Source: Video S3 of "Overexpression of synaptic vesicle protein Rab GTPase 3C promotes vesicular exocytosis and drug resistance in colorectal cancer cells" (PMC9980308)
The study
The authors ask whether the small GTPase RAB3C, a membrane-trafficking protein, affects vesicle release and drug response in human colorectal cancer cell lines. They raise RAB3C in some lines and lower it with shRNA in others, then collect and examine the extracellular vesicles.

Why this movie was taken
It is the control recording for the RAB3C knockdown set in DLD-1 cells; two companion videos show shRAB3C samples. No cells are filmed. Vesicles purified from conditioned serum-free medium were diluted (1:100 in the methods) in particle-free PBS and viewed by nanoparticle tracking analysis (NanoSight NS300, 488 nm laser, sCMOS camera). In this method bright spots are light from individual particles in liquid; no fluorescent label is mentioned for this recording. Single greyscale panel, no printed clock or scale bar. The caption gives 10 s (240 frames, so about 24 frames per second if played in real time; the methods state 60 s captures at 30 frames per second). Pixel size is not given.

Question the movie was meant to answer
How many particles are present in the control sample, how bright are they, and how do they move?

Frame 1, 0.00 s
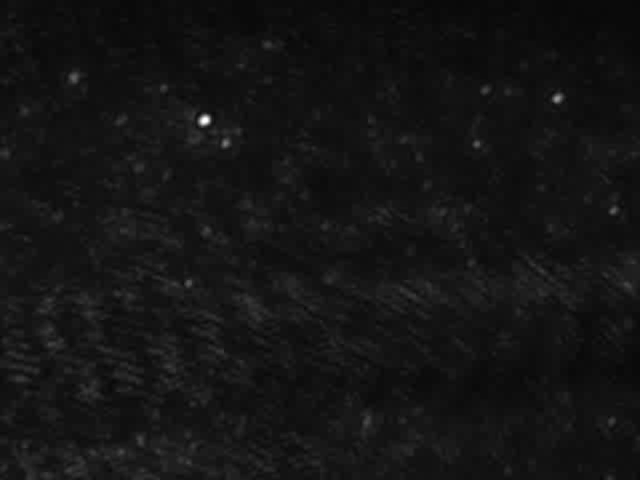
The particles in this liquid are probably mostly extracellular vesicles that DLD-1 colorectal cancer cells shed into serum-free medium, now cut off from the cells that made them. In cells generally, such vesicles leave either as exosomes, when multivesicular endosomes fuse with the plasma membrane, or by budding directly from the surface. Rab GTPases steer the membrane traffic behind the first route, so lowering RAB3C could alter how many vesicles escape or which kinds. This control supplies the baseline, after purification and dilution, for that comparison.

Each vesicle is a lipid-bounded sac that scatters the laser. Scatter climbs very steeply with diameter, and water molecules jostle small vesicles faster than large ones, so tracking their diffusion gives size.

At the start the suspension is sparse and mixed: roughly ten particles stand out, one far brighter than the rest, with many fainter spots near the detection limit. The brightest is probably a large vesicle or a clump, though a protein aggregate would scatter similarly, since no label identifies membrane. Some faint spots may be small or out-of-focus vesicles, but the striped haze is probably stray laser scatter and should not be counted. One frame cannot yet show diffusion or flow.

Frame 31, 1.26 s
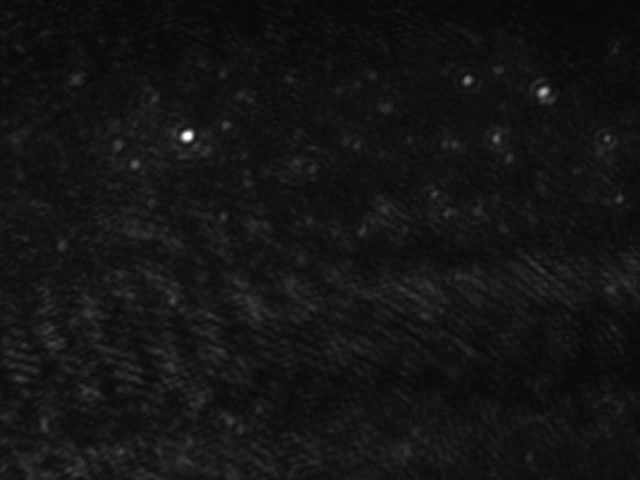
The particles are wandering independently, as expected when water molecules buffet them, with no vesicle-driven movement needed to explain it. The brightest one shifts in small, uneven steps toward the lower left, while the bright one on the far side moves left and slightly up, and some fainter ones end almost where they began. So any bulk flow is weak here, though a slight drift can't be excluded.

The far-side particle also flickers: its scattered light swings several-fold, often within one frame interval (about 0.04 s), throughout this stretch. Brownian motion in depth is too slow for such swings, so the cause is more likely a change in how the particle scatters, as when an irregular clump turns. Other particles gain rings or fade more gradually, which does fit movement through the focal plane. Brightness alone is therefore a poor guide to size. The brightest stays prominent, consistent with a large vesicle or aggregate. A faint neighbour closes on it and then separates, so they show no lasting attachment.

The striped haze stays put while particles move, supporting stray scatter. The suspension remains sparse.

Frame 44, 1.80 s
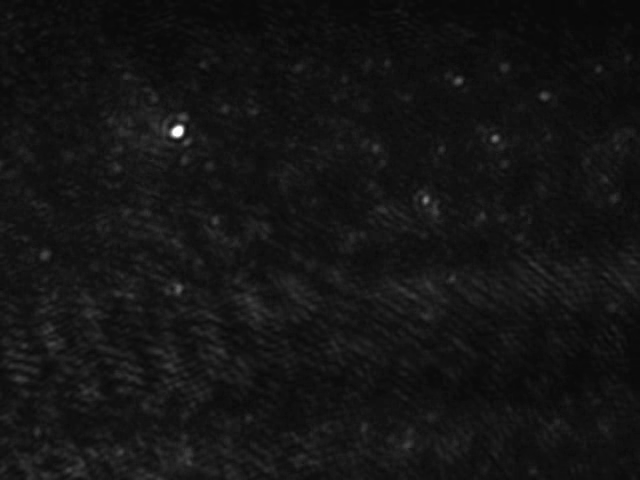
The particles are still diffusing, each on its own erratic path. The brightest first edges slightly downward, then climbs and ends up and to the left. One faint particle farther left travels farther in the same time, as a smaller vesicle would. Several shift left, but the far-side bright one ends almost where it began, so any shared flow remains weak.

That far-side particle keeps swinging between bright and dim from one frame to the next while barely moving sideways, and its dim images are often elongated at different tilts. Since the recording began it has diffused several times more slowly than a typical particle here, so it is probably larger. Together these fit a tumbling clump or irregular aggregate. The brightest particle dims for one frame while the far-side one is also dim, but the two do not fluctuate together overall and the fixed haze stays steady, so shared illumination is not the cause.

Elsewhere, a ringed particle is lost at the far edge and another gains rings nearer the centre, which fits slower movement in depth. The visible count is therefore only a momentary sample of the suspension.

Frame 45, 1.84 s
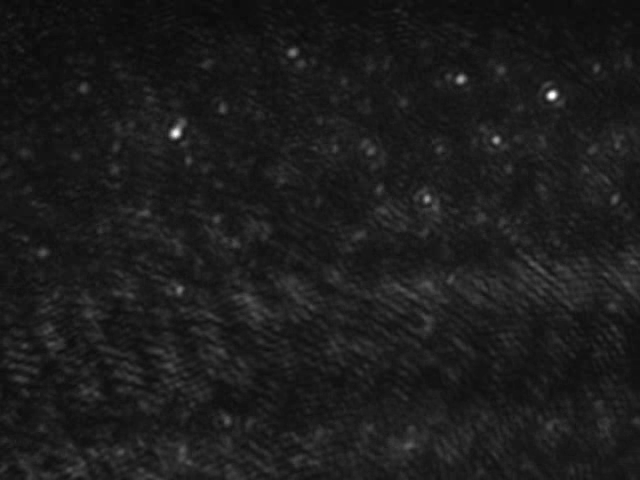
The vesicle suspension has not changed in any lasting way, but the light it returns jumps: the fixed haze brightens by about a fifth on the near side and by more than half on the far side within one frame. Haze cannot diffuse, so the laser light or camera exposure rose for that moment, and particles look brighter without having grown or multiplied.

A single frame interval gives each particle only a few water-driven steps. The brightest shifts slightly down and left, the far-side one moves farther to the right, and others make small, unmatched moves, so diffusion still outweighs any shared flow.

The far-side particle brightens more than its surroundings, to a round core with a ring, while the brightest one dims and loses much of its halo against the trend. These two changes therefore need a cause of their own, such as irregular bodies turning. The brightest now looks elongated toward a faint neighbour that was already beside it, so this may be overlap in projection rather than contact.

A few spots become clear at once near the upper and lower edges. Typical 100 nm vesicles diffuse only about half a micrometre per axis in this time, so these are probably particles lifted above the detection limit by the extra light, not a wave of arrivals.

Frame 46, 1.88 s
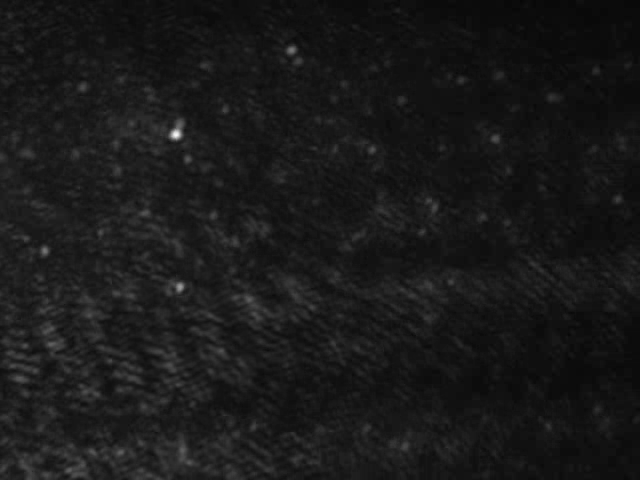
The vesicles are still present and diffusing, but the extra light is now leaving the far side: the fixed haze there drops back to its usual level, while haze on the near side is about half brighter than normal. A brief rise lasting about one frame, recorded by a sensor that reads progressively across the field, would look like this; a shift of the laser across the chamber would too. Far-side neighbours dim with their haze, and two smaller near-side particles brighten with theirs.

The far-side bright particle fades far more than that haze does, to a faint, slightly elongated spot almost in place. Shared light explains only part of its loss, so a tumbling irregular clump remains the better explanation for the rest.

The brightest particle and its faint neighbour stay close, which one frame can't distinguish from overlap. Fewer visible spots here therefore do not mean fewer vesicles. Diffusive steps remain a better guide to size than brightness, provided fading doesn't break the tracks.

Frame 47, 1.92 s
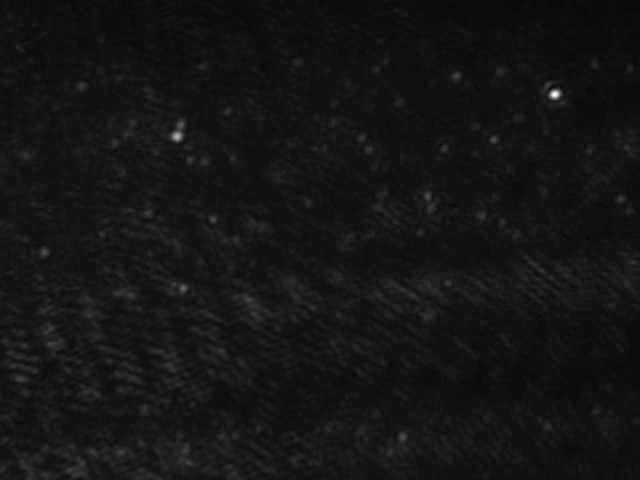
The suspended particles keep diffusing, but one now scatters far more light than the rest: the far-side particle flares from a faint smear to a sharp core with a ring, almost in place. The haze around it stays at its usual level and its neighbours barely change or dim slightly, so this flare does not come from the brief rise in light, which has ended.

A tumbling, irregular clump of vesicles or protein is the most plausible cause. In water, a clump several hundred nanometres across turns over in tens of milliseconds, about a frame interval, whereas a 100 nm vesicle turns far faster and would average out. A very local laser speckle could mimic this.

On the near side, the other bright particle and some smaller ones dim modestly as the haze there falls by about a third to its normal level, so they have simply lost the extra light. Near the upper edge, one of two close spots drops out, through defocus, dimming or overlap. The bright particle keeps its faint neighbour for another frame, making chance overlap slightly less likely without proving attachment.

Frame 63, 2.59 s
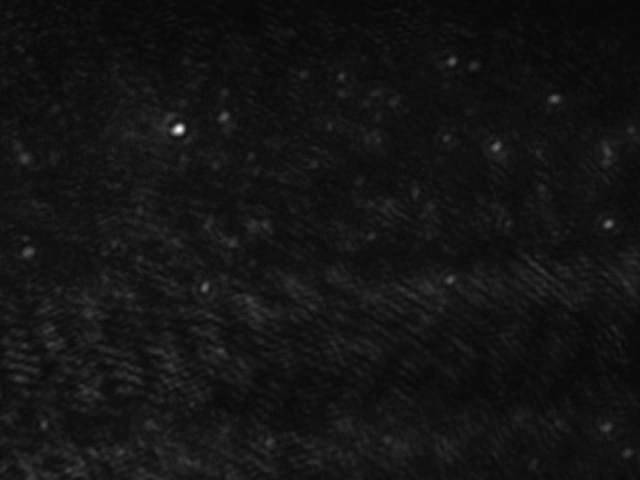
The particles remain in independent Brownian motion, and the brightest one's faint neighbour now looks like a separate body. The neighbour passes from its upper right to its upper left; the gap opens to about twice its starting width, then closes. A rigidly fused clump would hold its spacing, so chance proximity is more likely, although tumbling out of the image plane or a loose tether could also change the apparent gap.

The far-side particle repeatedly fades and recovers while staying nearly in place. Its elongated image points in a different direction from one frame to the next, which strengthens the case for an irregular clump that tumbles. The brightest particle also fluctuates, less strongly and not in step with it, and the fixed haze stays steady throughout, so changing illumination is not needed here.

Net displacements disagree: a particle near one edge moves left, a ringed one nearer the centre moves right, and one on the far side descends. Diffusion therefore still dominates over bulk flow. Other faint spots come and go, giving no evidence that the particle concentration changed.

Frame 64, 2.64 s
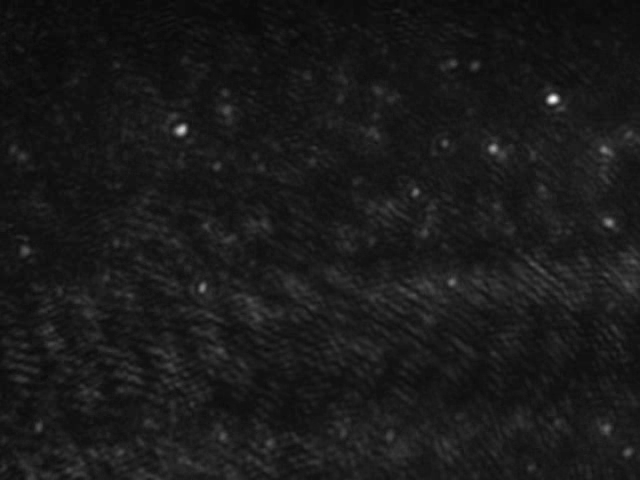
The suspended particles take only short Brownian steps in this single frame, and the main change is that more light reaches the camera from the far side. The fixed haze there brightens by about 60 per cent, that near the centre by about 30 per cent and that on the near side by only a few per cent, so far-side particles brighten without having changed.

One gains more than that: the far-side particle goes from a dim, slightly flattened spot to the brightest in view, more than tripling with hardly any sideways movement. The extra still favours an irregular vesicle clump or aggregate turning in the water, as in its earlier flares, though a local bright patch of laser light could do the same. The previously brightest one, still beside its faint neighbour, dims a little. Near the far edge, a drawn-out, two-lobed spot becomes more compact and brighter; it could be another tumbling clump or two vesicles overlapping.

Steps again disagree in direction: the formerly brightest particle shifts right, the flaring one left, and a smaller one nearby down and left. I see no shared flow, and spots fading elsewhere do not mean vesicles were lost.

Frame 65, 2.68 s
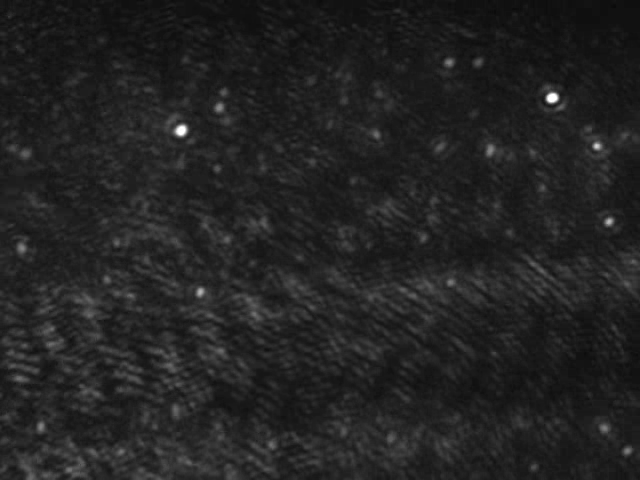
The suspended particles take another round of water-driven steps, while the extra light now covers the whole field: the haze is about 1.7 times its usual brightness on both sides. Particles and haze brighten together, so many spots stand out more clearly without any vesicle having been added or enlarged. Because earlier frames showed the far side brighten first, the light or exposure probably stepped up once and was recorded progressively across the field.

The near-side bright particle recovers its brightness as the haze around and below it brightens, so that gain probably comes from the extra light. The far-side one stays bright for a second frame, with a clearer ring; tumbling is still possible but gains no support here. Bright and dim particles take steps of similar length, so one frame of random motion cannot sort large bodies from small ones. Directions differ, so I see no shared flow.

A mid-field particle disappears and two others near it blur or dim without a matching loss of haze, suggesting movement out of focus or a change in orientation. These are losses from view, not from the suspension.

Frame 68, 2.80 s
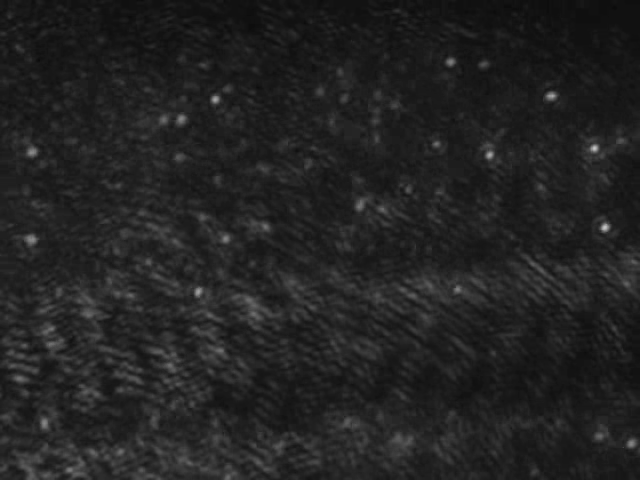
The two brightest bodies lose most of their scattered light over about a tenth of a second, while many dimmer particles around them persist. The near-side one fades step by step until it barely outshines its faint neighbour, and the far-side one shrinks to a flattened spot almost in place. The fixed haze stays at its raised level throughout, so the light supply did not fall and each body itself sends less light to the camera.

Neither spreads as it fades, so defocus is unlikely. For the far-side body this is one more of its many swings, as expected of a turning clump. The near-side one had been steadier, so its fall is unusual: a clump near a micrometre would turn about this slowly, but it could also have moved into a dimmer part of the beam. Their shared timing is probably coincidence, because the two have not fluctuated together before.

The neighbour now sits apart, having shifted from upper left to directly left of the near-side body, which supports two separate bodies. The near-side body climbs, near-edge particles move right, and two far-side ones move down and left, so I still see diffusion without clear shared flow.

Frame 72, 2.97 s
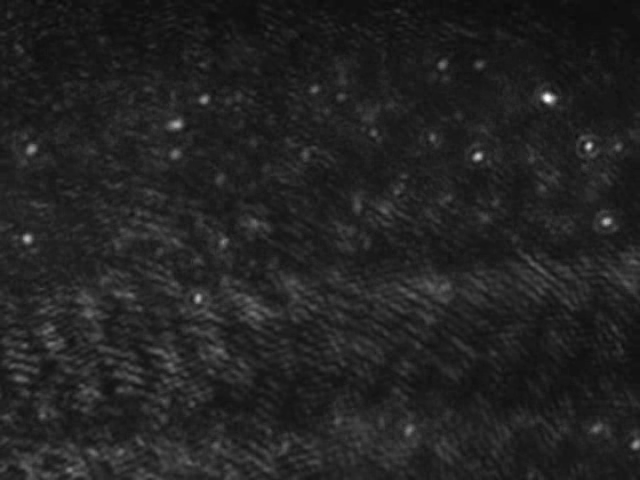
The vesicle suspension now shows a weak shared drift on top of diffusion. Most of the particles I can follow end farther left, by unequal amounts and with mixed vertical steps, while the stray haze stays put. My earlier reading of no shared flow was therefore too strong for this interval; slight convection or residual flow from loading is likely, though a short run of random steps could add to it.

The far-side body stays dim and flattened for two frames, then flares within one frame interval and remains bright, while most neighbours change far less. The near-side body does not recover with it, which weakens a common laser cause for their earlier dimming. So abrupt a rise also fits poorly with the slow-turning, micrometre-sized clump I proposed; a smaller tumbling clump or a local laser speckle remains possible.

The near-side body and its faint neighbour close again into one elongated spot. Overlap explains this, but their repeated return keeps a loose tether possible.

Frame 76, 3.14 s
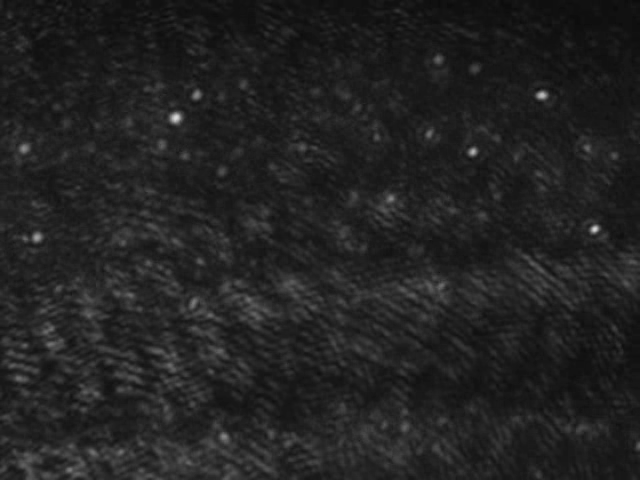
The vesicles keep diffusing on a weak shared drift: most particles I can follow again end slightly to the left, by unequal amounts, while one near the near-side edge moves right. A second interval makes residual flow more likely than chance.

The far-side body stays bright for two more frames, then drops within one frame interval to a flattened spot that holds for another. I earlier took such abruptness as evidence against a micrometre-sized clump, but that was too strong: light from a clump larger than the wavelength changes sharply with angle, so a small turn could switch it. A local speckle could too.

The near-side body brightens, stretches, then ends as one compact spot, its neighbour no longer resolved, probably through overlap or fading.

Near the far edge, one ringed particle fades as another loses its ring and sharpens, fitting opposite movements in depth. Mid-field particles emerge as others fade, so the visible sample turns over without showing any change in vesicle number.

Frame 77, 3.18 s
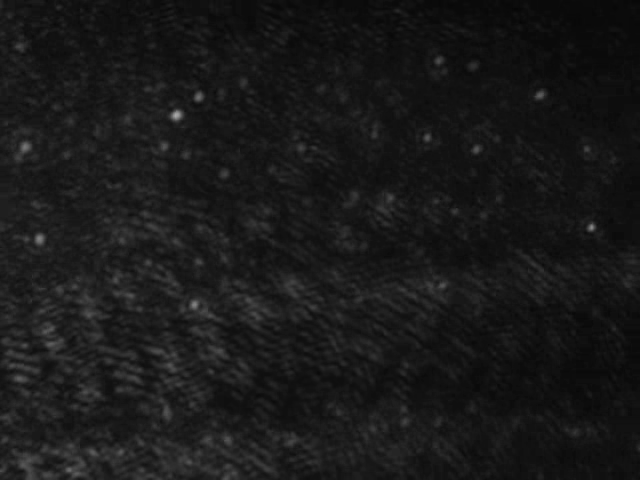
The vesicles on the far side did not leave or shrink; they have lost the extra light that had covered the whole field for about half a second. In one frame interval the haze there falls by about 40 per cent, back to its original level, while near-side haze falls only slightly and most near-side particles stay visible. The far side also brightened first, so the light or exposure has probably stepped down once and is being recorded progressively across the field. The far-side body and two other bright particles dim with their haze, which simultaneous tumbling could not explain. The flattened body also becomes tilted, as a turning clump would, but a neighbour is similarly tilted, so optical distortion may contribute to its shape.

Near-side particles mostly step slightly right, against the leftward drift of the last two notes, whereas far-side ones move both ways. That drift is therefore not a steady, uniform flow, although one frame is too short to separate a local current from random steps.

Low on the near side, a faint ring becomes a compact, brighter spot without a matching gain in haze, so a vesicle or aggregate has probably diffused toward focus. Another faint particle below it fades, and nothing here indicates a change in vesicle number.

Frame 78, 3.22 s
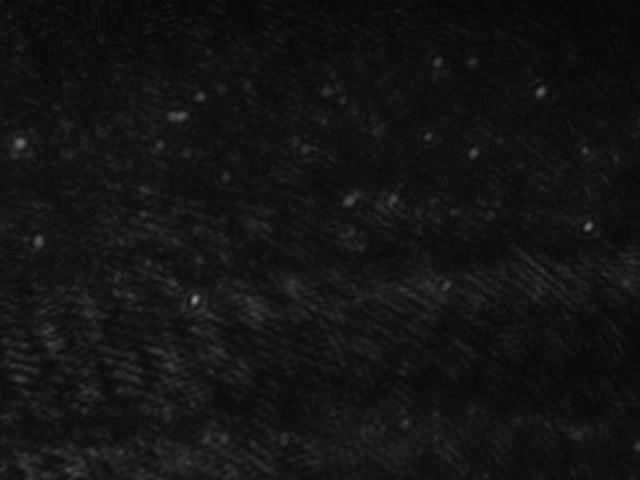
The near-side vesicles now lose the extra light as well: the bright body there and several other particles dim together with the fixed haze, which falls by about a third to its original level. The far side returned to normal one frame earlier, so the whole field is back where it was before the half-second brightening, and none of these changes indicates vesicle loss.

One particle behaves differently. The low near-side one climbs slightly and sharpens to a brighter core with a dark surround and ring while its haze fades, so it is probably still diffusing through focus, although its tilted shape would also fit a turning clump.

The near-side body dims more than its haze and becomes two nearly equal lobes side by side. Its companion has probably reappeared on the left, favouring overlap over loss in the last second. A pair staying close this long makes a loose tether somewhat more plausible, but a single elongated aggregate could look similar.

Near-side steps are now mixed, with some leftward and mid-field spots rightward, so last frame's rightward tendency was probably chance.

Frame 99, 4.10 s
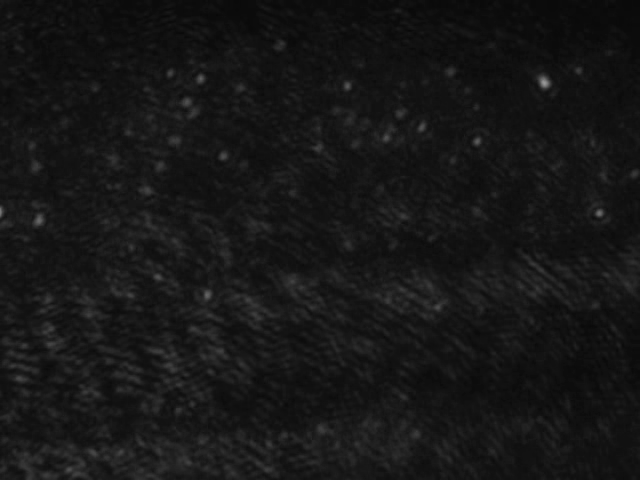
The vesicles still diffuse separately, and the particle that once outshone all others has stayed dim for nearly a second: with the lighting back to normal, the near-side body scatters less than a quarter of the light it did in the first two seconds. It has also climbed toward the upper edge. A lasting loss fits a body that has moved in depth or into a weaker part of the beam better than tumbling, which should bring the light back.

Most particles I can follow end slightly higher, often to the right, but the shared part is only about twice its uncertainty, so this is at most a weak flow on top of diffusion.

The far-side body goes on flaring and fading within single frames, almost in place, so tumbling still fits it best. The low near-side particle likewise dims within about 0.1 s, then partly recovers, shines with a ring and fades again, so passage through focus alone is too simple for it.

The near-side body merges into one often elongated spot, then shows a companion at its lower right. If this is the same companion, a loose tether is more plausible, but a newcomer could overlap. Another particle enters at the near-side edge as mid-field spots come and go, and the whole field brightens slightly in the last frame, so the visible sample changes without evidence of altered concentration.

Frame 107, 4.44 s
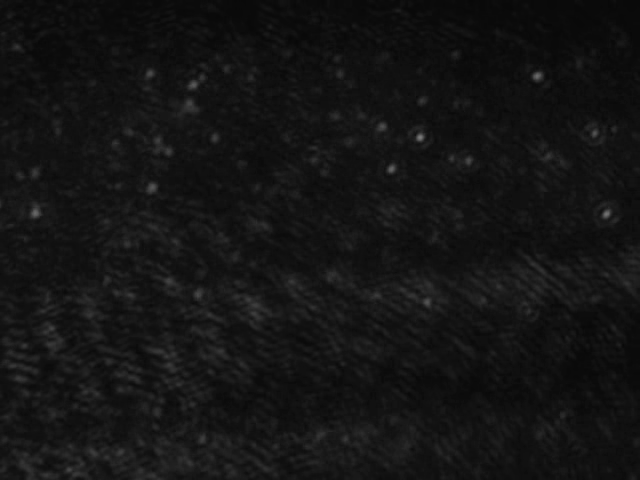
The vesicles go on diffusing, and last note's upward drift does not hold across the suspension. Several near-side and upper particles end farther left or up, but two in the far-side middle descend, and the one near the far edge moves slightly right. Any residual flow is weak beside the random steps.

The far-side body dims, flares and dims again within about 0.25 s while creeping left and up. Below it, another particle emerges and sharpens, vanishes for a sampled frame, then returns almost in place. A round trip through focus that fast is unlikely, so uneven laser light or a turning clump is more plausible. A ringed neighbour stays visible throughout, which rules out a field-wide dimming.

Slower changes fit movement in depth better: a far-side spot grows out of the haze and keeps a ring. The near-side body ends as a dim, diffuse patch with its companion unresolved, so this interval cannot test the tether. Fading spots offset emerging ones, with no sign of vesicle loss.

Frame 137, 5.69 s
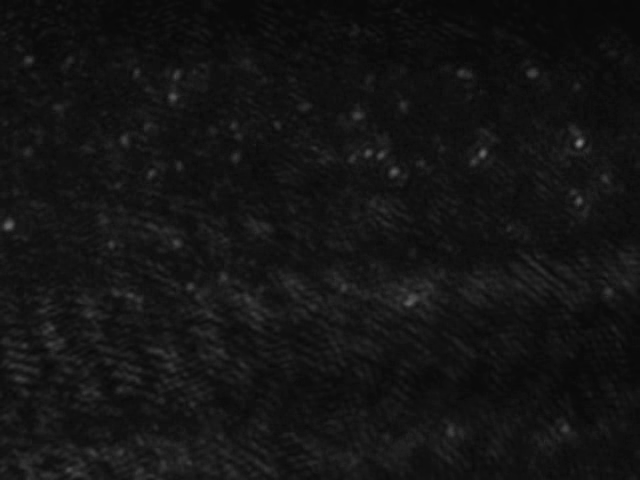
The vesicles are spreading by diffusion in mixed directions. Two far-edge particles end farther left, one lower and one higher, while a ringed mid-field particle sinks and fades. A brighter one nearby goes left, then returns almost to its start. In water, a 100 nm vesicle would typically diffuse about 3 µm per axis in 1.25 s; this one's individual steps are as long as those of most others here, so its small net travel is random steps cancelling and not a sign of a larger body.

That returning particle briefly outshines everything around it, then drops back while its neighbours change little. The far-side body, now near the upper edge, keeps flaring and fading several times almost in place, while another particle to its near side varies less. Such particle-by-particle changes, under steady haze, fit turning aggregates or local laser speckle better than field-wide illumination.

In the haze band, a newcomer appears beside an existing particle, brightens, and the two close into one elongated patch. Overlap in projection explains this without fusion or aggregation. Two spots also emerge near the lower edge, probably from depth, so the vesicle concentration need not have changed.

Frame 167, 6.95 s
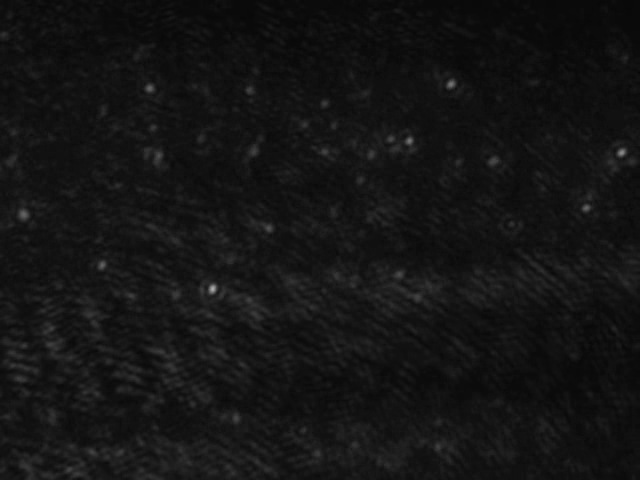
The vesicles keep diffusing apart on independent paths. The far-edge bright particle travels mostly right and the one below it only slightly, while the upper far-side particle that stays visible moves left. No common flow stands out from the random steps.

Two apparent pairs also come apart. The elongated patch in the haze band opens into two spots before both fade and one emerges higher up, and the drawn-out far-side spot resolves into a brighter particle with a fainter one to its left. Both cases favour separate vesicles overlapping in projection over fusion or a rigid clump, although identity is uncertain while the spots dim.

The other upper far-side particle is the same flickering body followed since the start. It flares, fades and recovers almost in place, with its image pointing in different directions, and ends as a faint smear, while its neighbour persists; tumbling again explains this better than defocus. Beside the haze, a particle brightens, dims and returns with a ring. A far-side spot ends as a hollow ring, as an out-of-focus vesicle would. The lower-edge spots fade, but none of this shows vesicle loss.

